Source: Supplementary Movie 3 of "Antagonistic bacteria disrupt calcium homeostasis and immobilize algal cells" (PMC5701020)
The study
The authors grow the single-celled, biflagellated green alga Chlamydomonas reinhardtii with the soil and freshwater bacterium Pseudomonas protegens, and test what the bacteria and the compounds they secrete do to the algae. One such compound is orfamide A, a cyclic lipopeptide.

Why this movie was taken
It tests purified orfamide A alone, with no bacteria present. Wild-type algae grown in TAP medium (about 3 million cells per ml) were placed as a drop of about 20 µl on a glass slide, and orfamide A was carefully added to 35 µM. This movie is the recording after the addition, taken about 30–60 s later according to the methods; companion movies show algae before treatment, and before and after methanol, the solvent control. Single bright-field panel in greyscale, ×200 magnification; no fluorescent marker. The dark or bright round to oval bodies are algal cells, many out of focus in the depth of the drop. Red scale bar 100 µm. No clock is printed and the frame interval is not stated.

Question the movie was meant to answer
Does orfamide A alone affect the movement of the algal cells, and if so, how?

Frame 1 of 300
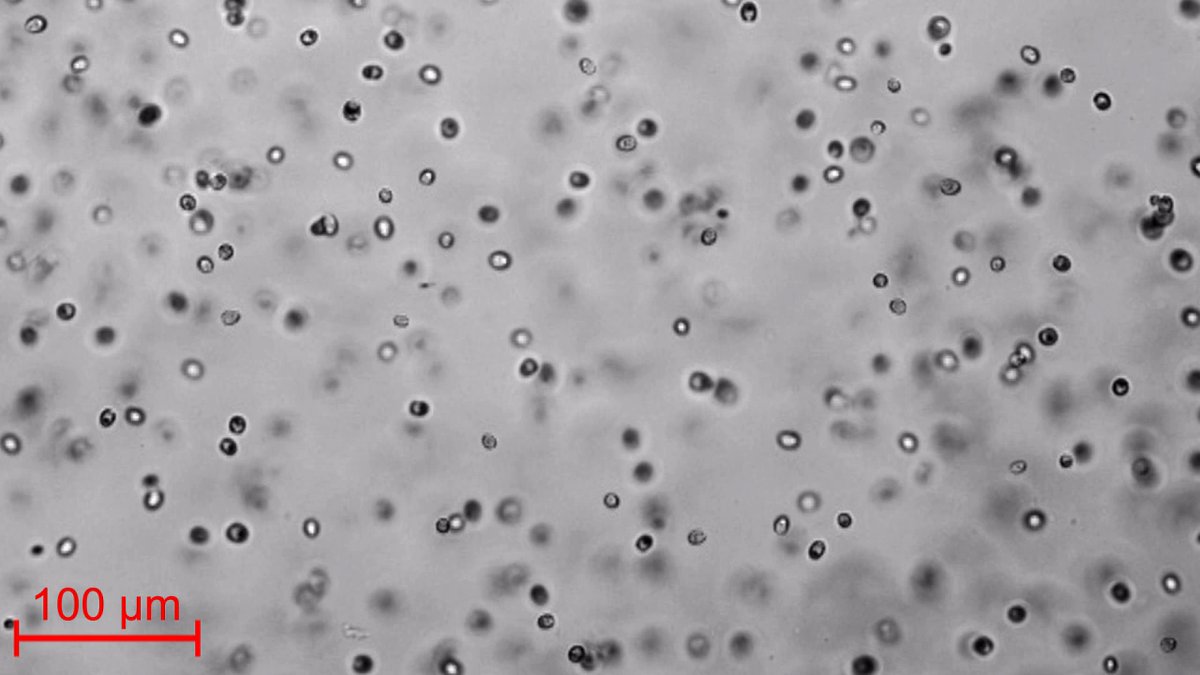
Each round to oval body, roughly 10 µm across, is a single Chlamydomonas cell, whose cup-shaped chloroplast and refractile wall give most of the contrast. Such a cell normally swims by beating two anterior flagella in a breaststroke about 50 times a second, covering on the order of 100 µm per second. Dynein motors drive the beat using ATP, and calcium entering through membrane channels sets the waveform, triggers reversals and, if it rises sharply, can make the cell shed its flagella.

Orfamide A is an amphiphilic lipopeptide, so it could act at the algal membrane, perhaps by disturbing calcium balance. With no bacteria in the drop, any change in swimming would point to the compound itself, provided the methanol control leaves swimming intact.

The cells have already been exposed for about 30–60 s. They are spread through the depth of the drop, mostly single, with a few pairs and small groups that may be chance overlaps or sister cells. Most in-focus cells keep smooth, compact outlines, so widespread lysis is not evident, although a few look pale or irregular. Flagella cannot be resolved, and one frame cannot show whether the cells swim. The test is whether they change position by many body lengths or stay put, apart from passive drift and settling.

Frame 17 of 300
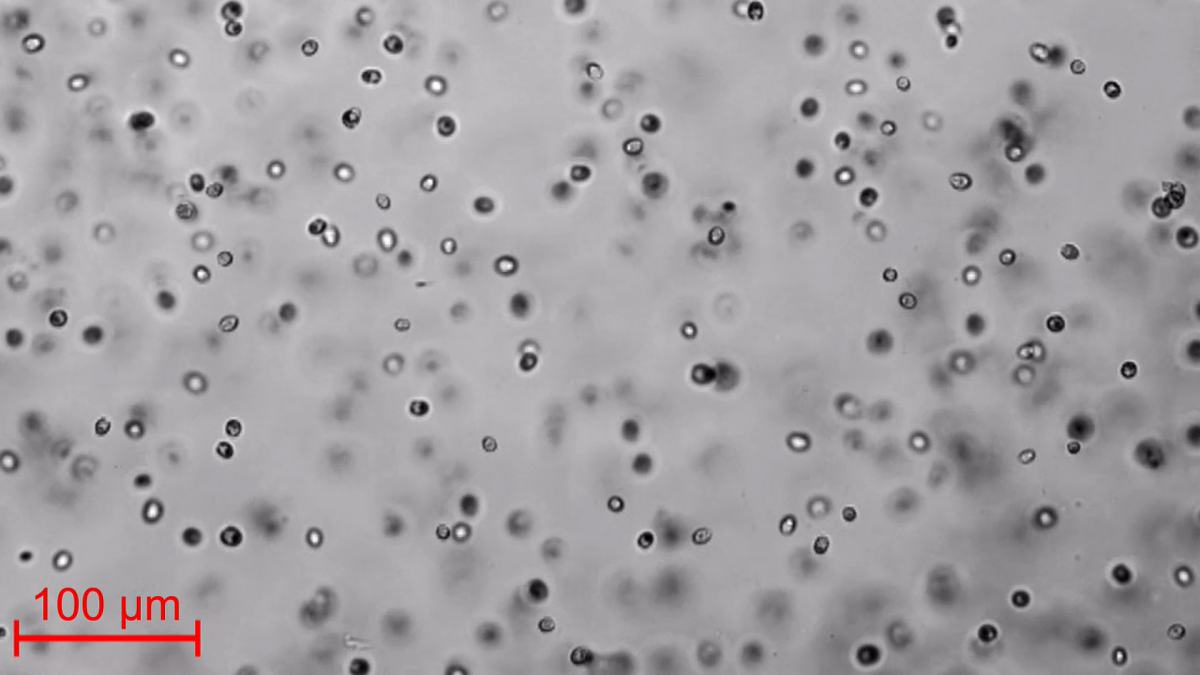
The algae are not swimming: focused cells have typically moved about 7 µm, less than one body length, and nine in ten have moved less than about 13 µm. Neighbours at the same depth shift together. Most cells on one side of the field creep downward while most of those on the opposite side climb and move outward, and several blurred cells at other depths slide farther, about 10–20 µm. Swimmers would scatter in independent directions, so this looks like a slow, layered circulation in the drop, probably from evaporation or the recent addition, carrying passive cells. Some cells also tilt, and overlapping ones separate, which shear could explain, although a weak residual beat remains possible.

Propulsion therefore appears already lost at the start of the recording, consistent with fast action by orfamide A. The flagella may be stalled or shed, perhaps after calcium influx, but they are not resolved here. The unknown frame interval prevents a speed estimate. Most focused cells keep intact outlines, so immobility does not require lysis.

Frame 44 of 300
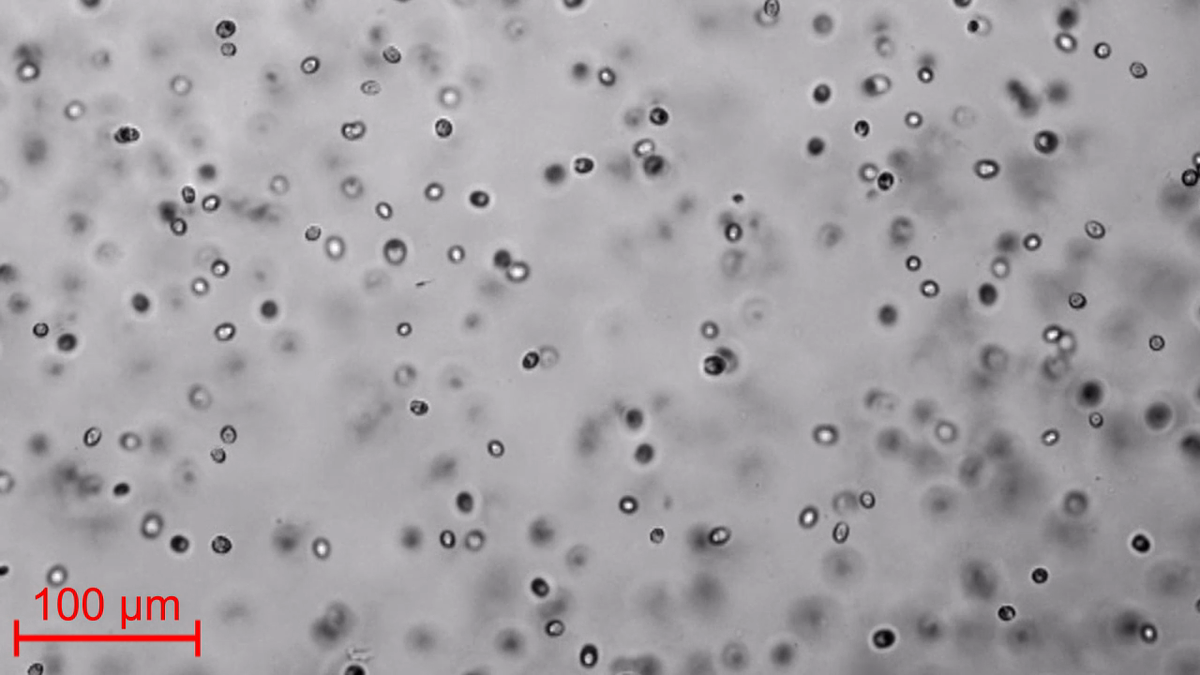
The algae remain without propulsion, and no recovery is visible. Focused cells typically move 10–15 µm over this interval and at most about two body lengths (about 20 µm). They go steadily, along smooth paths shared with neighbours; no cell turns, reverses or darts. Cells near the middle move least, about 6 µm, while those on one side descend and those on the other climb and move outward, by about 17 µm, and many pairs at the same depth keep their spacing. This strengthens the earlier reading of a flow that both turns and stretches, carrying passive bodies, since flagellar swimming would break that pattern.

Several dark bodies become sharper or paler together, as if many cells are shifting relative to the focal plane. Non-swimming cells, denser than water, should sink, but focus drift or vertical flow would look the same. Some oval cells also tilt gradually, as shear or settling could cause.

Body outlines stay intact in most focused cells, with no visible wave of bursting. The deficit therefore probably lies in the flagella or their control, though whether they are stopped or shed remains unresolved.

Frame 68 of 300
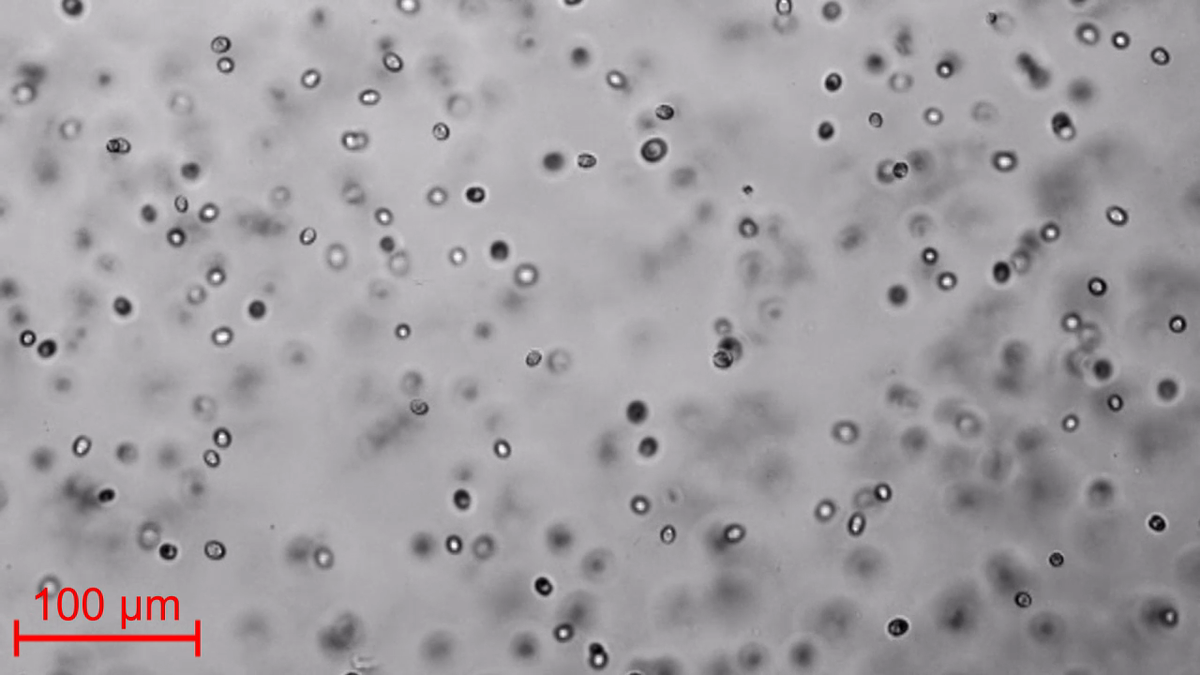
The algae still show no self-propulsion and no recovery: over this interval, focused cells shift only about one to one and a half body lengths, steadily and without darting or turning. Cells on opposite sides of the field continue to separate, and one side also descends while the other climbs, so the fluid is turning as well as stretching. Neighbours at the same depth keep their spacing. Blurred cells at another depth follow a shared, somewhat different heading, so some overlapping bodies slide apart while others come to overlap. This is what layered flow would do to inert cells, and it argues that many apparent pairs are not attached.

Across the field, many dark cells become thin-rimmed and detailed, while already detailed cells gain bright centres. One ordered sequence in so many cells indicates a common shift through focus, from settling or focus drift, rather than pigment loss or lysis. Outlines mostly stay intact. Orfamide A has therefore probably disabled the flagella or their control while leaving the cell bodies whole, although intact outlines do not rule out a leaky membrane.

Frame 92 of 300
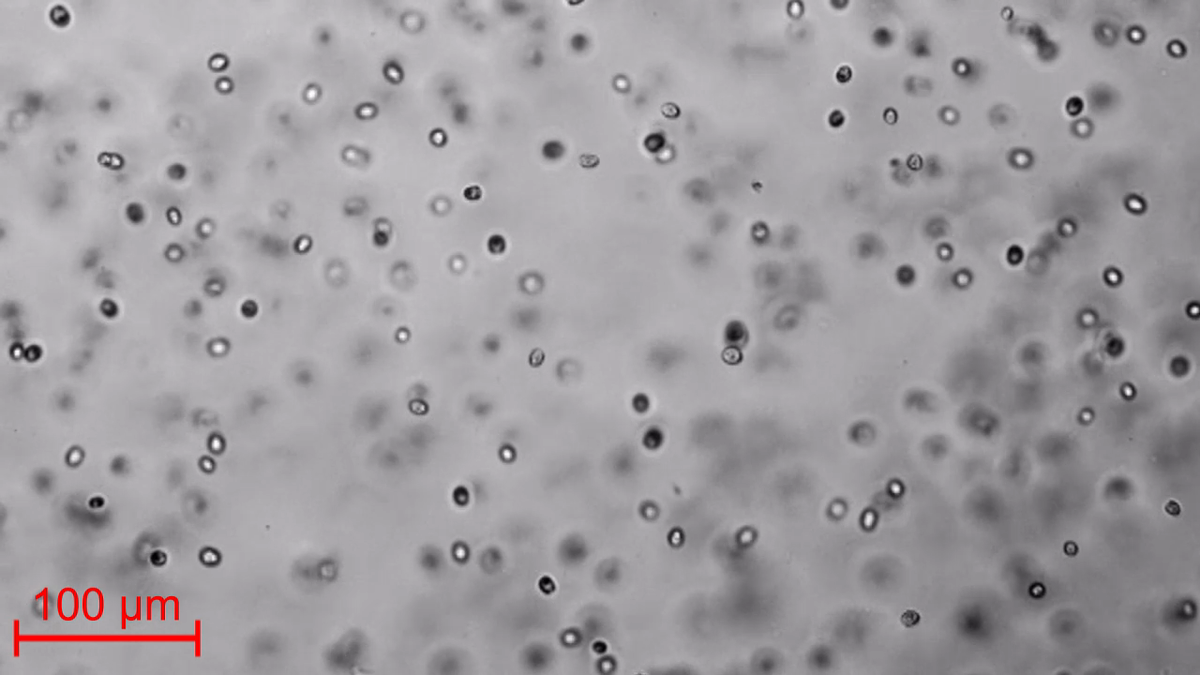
The algae remain passive, with no recovery: focused cells typically shift about 8 µm and at most about 16 µm, steadily, and none darts, turns or breaks from its neighbours at the same depth. A small irregular particle near the middle, too small to be an intact alga, drifts about as far as the cells around it, which supports fluid carrying cells that generate no useful thrust.

Direction tracks depth. Near the middle, dark-looking cells creep one way while bright-centred ones, on the other side of focus, mostly creep another, so overlapping bodies slide apart. This fits shear between fluid layers and makes weak individual swimming a poorer explanation. One touching pair travels together, either sister cells or two cells at one depth.

More dark cells turn detailed, and detailed ones turn bright-centred, as the shift through focus continues. Outlines remain intact without visible bursting. Orfamide A probably still holds the flagella inactive, or they have been shed; sustained calcium imbalance could do either, but neither flagella nor calcium is visible here.

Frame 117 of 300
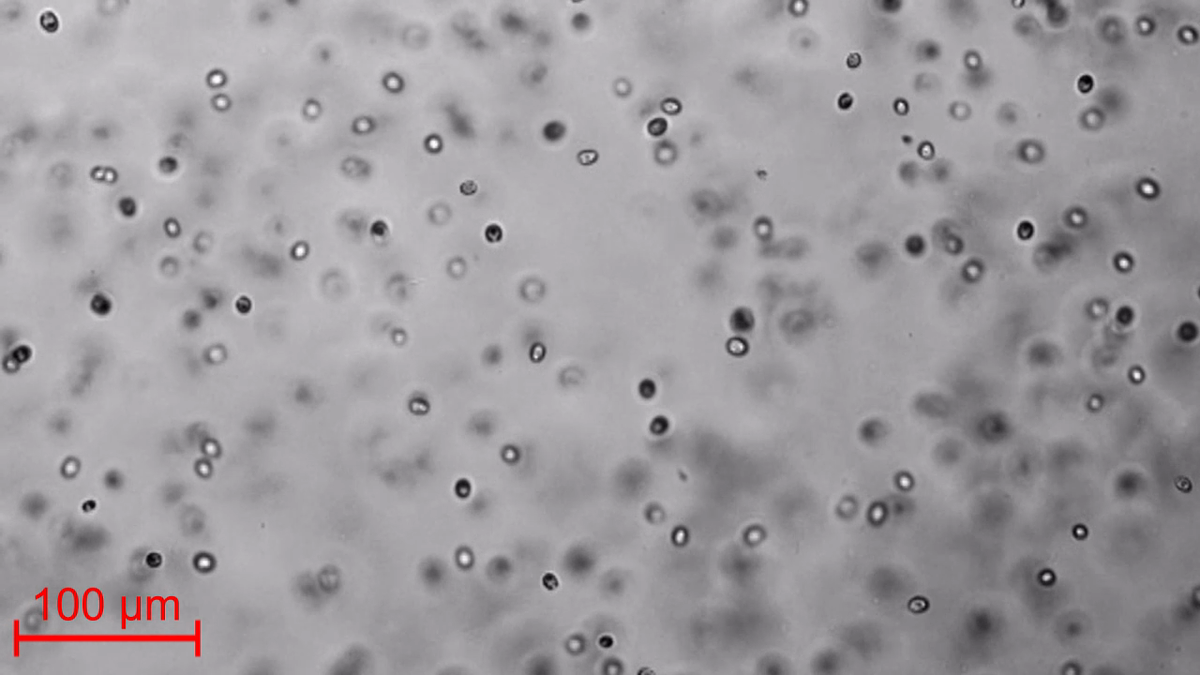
The algae stay immobilised, with no sign of recovery in any cell I can follow. Focused cells drift at most about 15 µm, at a steady pace, and an oval cell near one margin keeps its long axis nearly fixed as it goes. Paths still follow depth and region: on one side of the field, dark-looking cells creep one way while bright-centred cells creep another. Two neighbours at that edge come to overlap this way, and their different headings suggest crossing layers rather than adhesion. One touching pair keeps its spacing, so it may be sister cells.

A lasting stop is informative. In Chlamydomonas, a calcium-triggered photoshock normally ends within about a second, whereas shed flagella take an hour or more to regrow. If filmed at ordinary video rate, this persistence fits shedding or sustained paralysis better than a brief avoidance response, though it cannot separate the two. Bodies remain whole, and their appearance keeps changing in the same order through focus, without visible bursting.

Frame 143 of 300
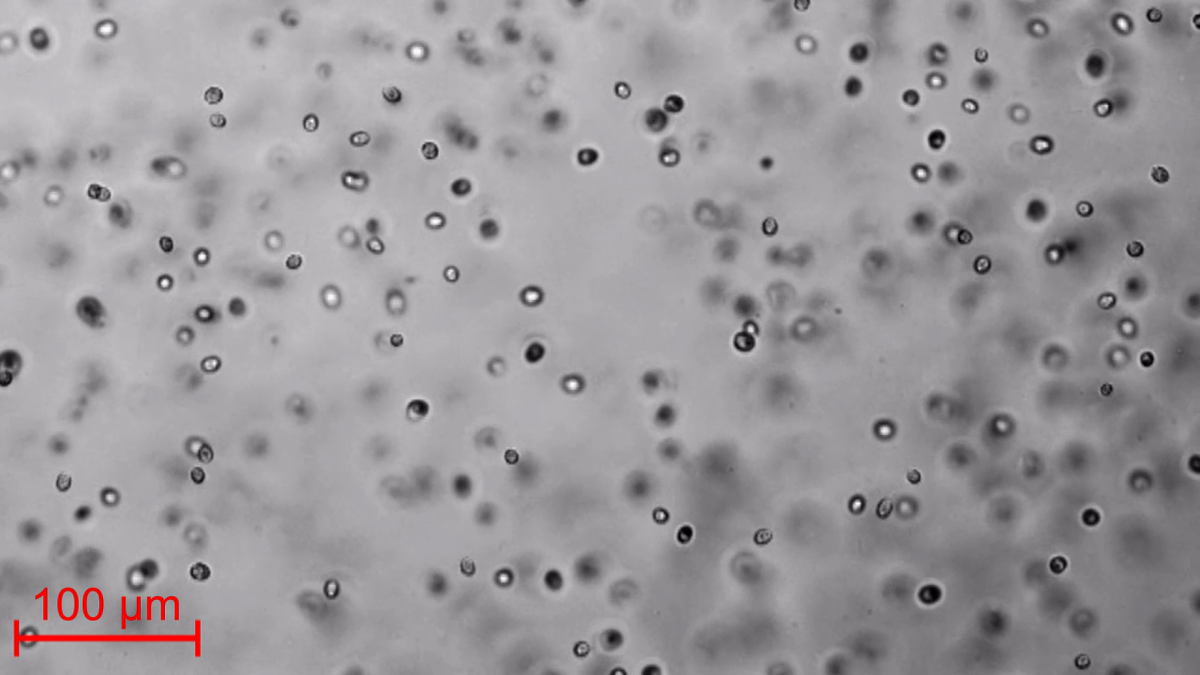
The algae remain without visible propulsion, and the new evidence is that this holds at more than one depth. In the last few frames of the interval the focal plane shifts: bright-centred cells become detailed, detailed ones turn dark, and faint rings sharpen into bright-centred cells. This reverses the earlier slow sequence and happens across the field within a few frames, so it is refocusing, not a cell response. Even the small non-algal particle near the middle darkens with the cells.

The cells brought into view also show no darting or turning. Most trackable cells drift only about 5–12 µm: those on one side descend, those on the opposite side move outward and climb, and those near the middle move least. This is the same turning, stretching flow as before the refocus. One touching pair sharpens in step and stays together, so its two cells share a depth and could be sisters.

Bodies mostly look whole after refocusing, without visible bursting. Orfamide A has therefore probably disabled flagellar propulsion throughout the sampled depths, though stalled and shed flagella still cannot be distinguished.

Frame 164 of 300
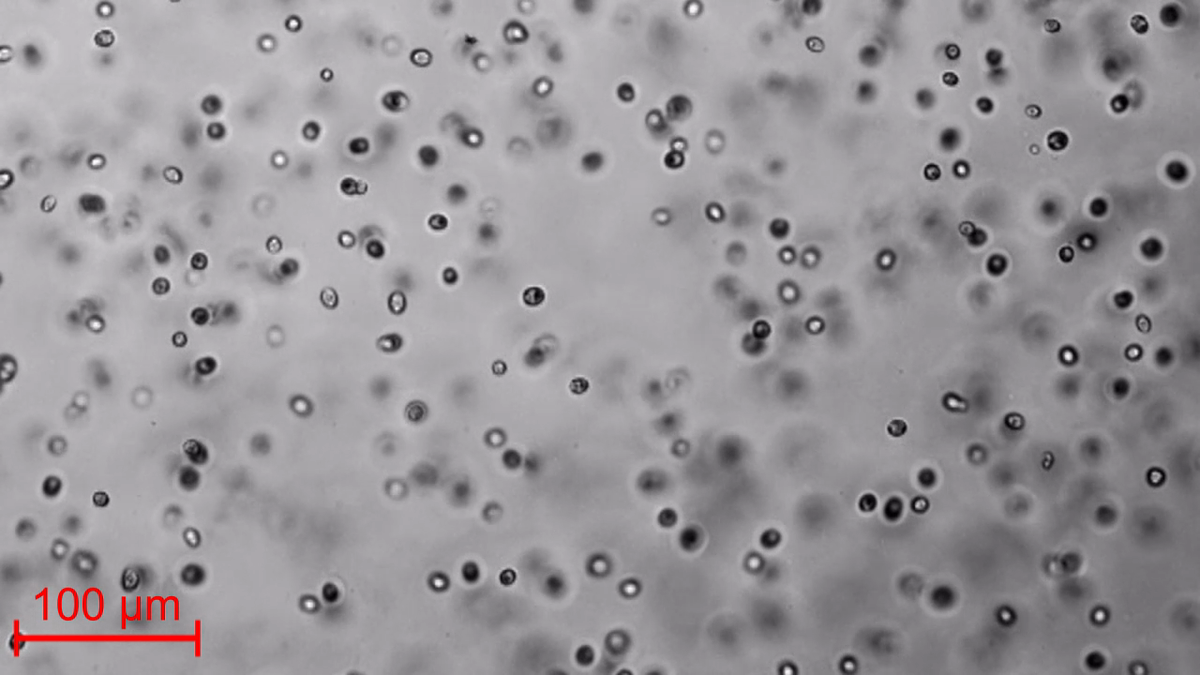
The algae remain without propulsion, and cells newly brought into focus show the same deficit. Within a few frames early in the interval, detailed cells turn dark, bright-centred ones gain detail and faint rings sharpen across the field, a second step of refocusing in the same direction rather than a cell response. The newly sharp cells do not dart or turn either.

Near one margin, cells in different states of focus move outward together at a steady pace, by about 6–10 µm; on the opposite side most creep the other way by about 2 µm, and central cells move little. The turning seen before has almost stopped, leaving an outward stretch. Three neighbours keep nearly the same spacing. Flow carrying inert bodies still explains this better than residual beating.

Refocusing also resolves an elongated body and a small two-lobed one. Their shapes persist as they drift, so they could be attached sister cells, overlapping cells or deformed ones. Most other bodies look whole and none visibly bursts, so orfamide A's main visible effect remains loss of motility, with stalled or shed flagella still indistinguishable.

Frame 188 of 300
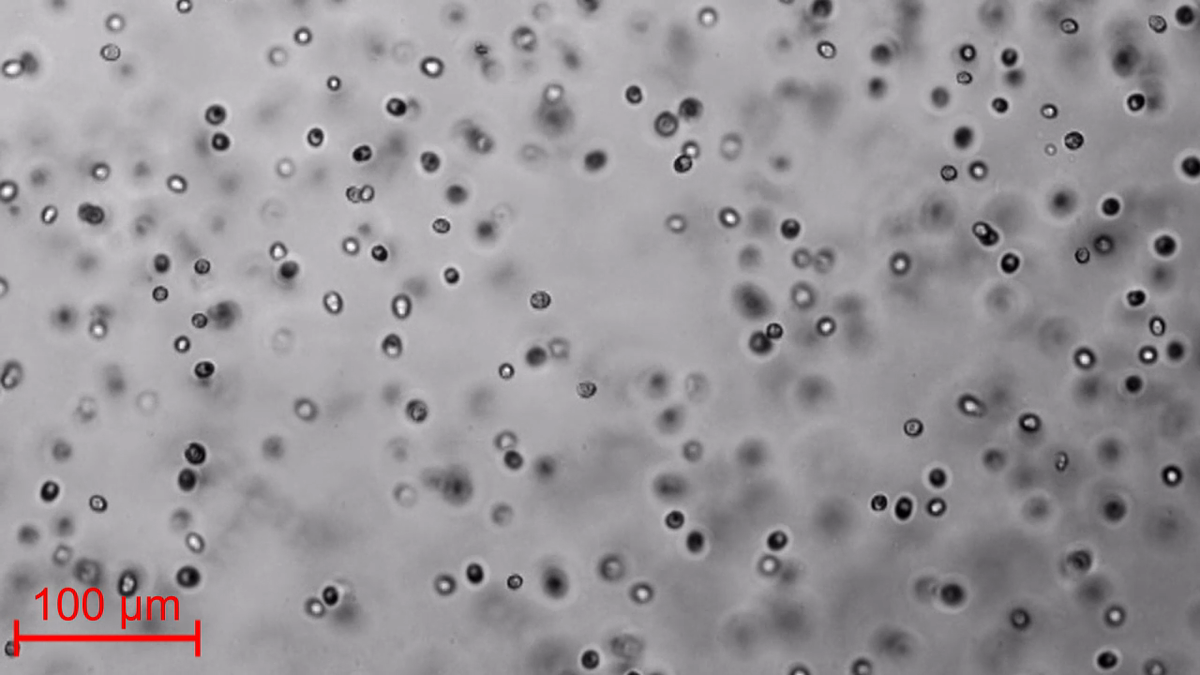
The algae remain without visible self-propulsion, and the cells I can follow drift steadily by at most about 12 µm without darting, turning or recovering. Most of the field now slides the same way, faster toward one side, and the earlier turning is nearly absent; such a change shared by so many cells belongs to the fluid. Among three neighbours on the faster side, the two dark cells advance about 6 µm together while the bright-centred one, on the other side of focus, goes about 8–9 µm the same way, widening the gap. This graded speed fits flow that varies with depth, carrying inert bodies. A tightly apposed pair nearby travels as a unit, so its cells may be attached sisters.

With no refocusing jump, dark cells gradually gain detail, so the slow focal shift has resumed. The sharp cells may therefore include some that settled out of focus before, as well as cells from another layer.

The elongated and two-lobed bodies keep their shapes, and no cell visibly bursts. Persistent flagellar failure, whether paralysis or shedding, remains the likely effect of orfamide A.

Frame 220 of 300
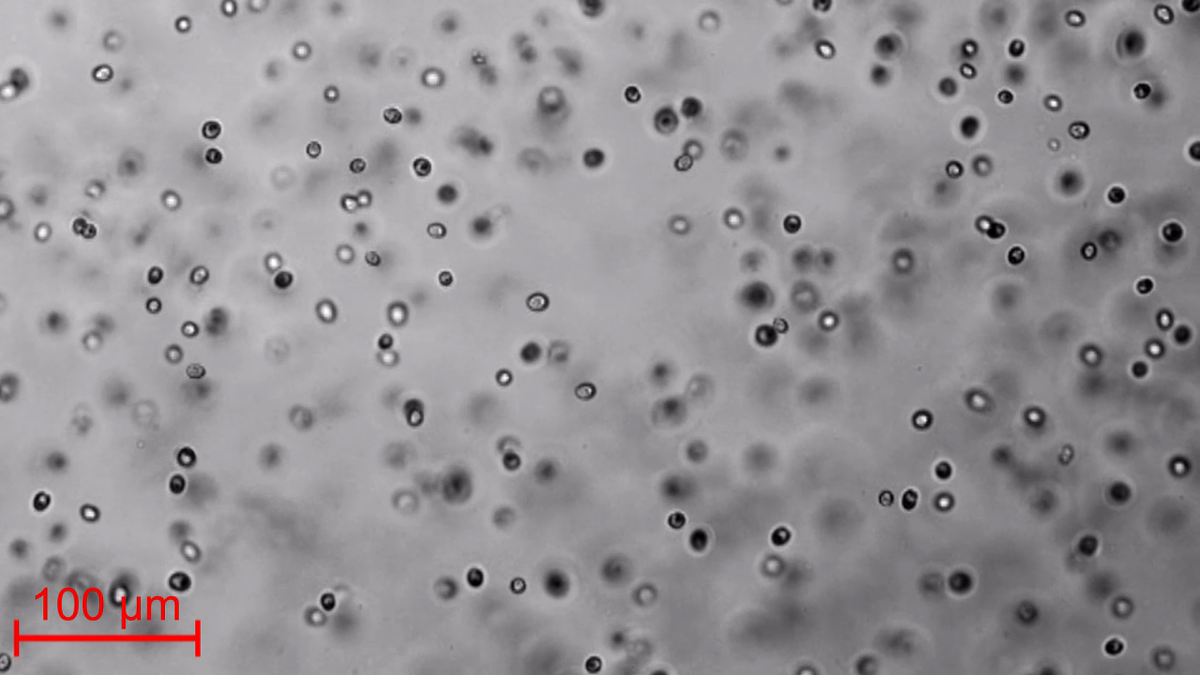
The algae still behave as cells without propulsion. Over this interval focused cells move steadily by about 12 µm at most, with no darting, turning or recovery. Cells on one side move outward and down the field, those on the opposite side move outward and up it, and central cells scarcely move. The fluid is thus turning again and stretching more weakly, a graded, shared pattern that independent flagellar beating would not produce.

Apparent doublets behave in different ways. An oval body on the descending side opens into a dark cell and a bright-centred one, so it was two cells overlapping at different depths. On the ascending side, the elongated body keeps its tapered outline as it blurs, so attached, overlapping and misshapen cells all remain possible there. A closely apposed pair on the descending side sharpens and travels together while its axis tilts, as a joined pair would in turning fluid, so these could be attached sisters.

Dark cells continue to become detailed, consistent with settling or focus drift, and none visibly bursts. Orfamide A's motility block therefore persists, probably through stalled or shed flagella, which the images cannot distinguish.

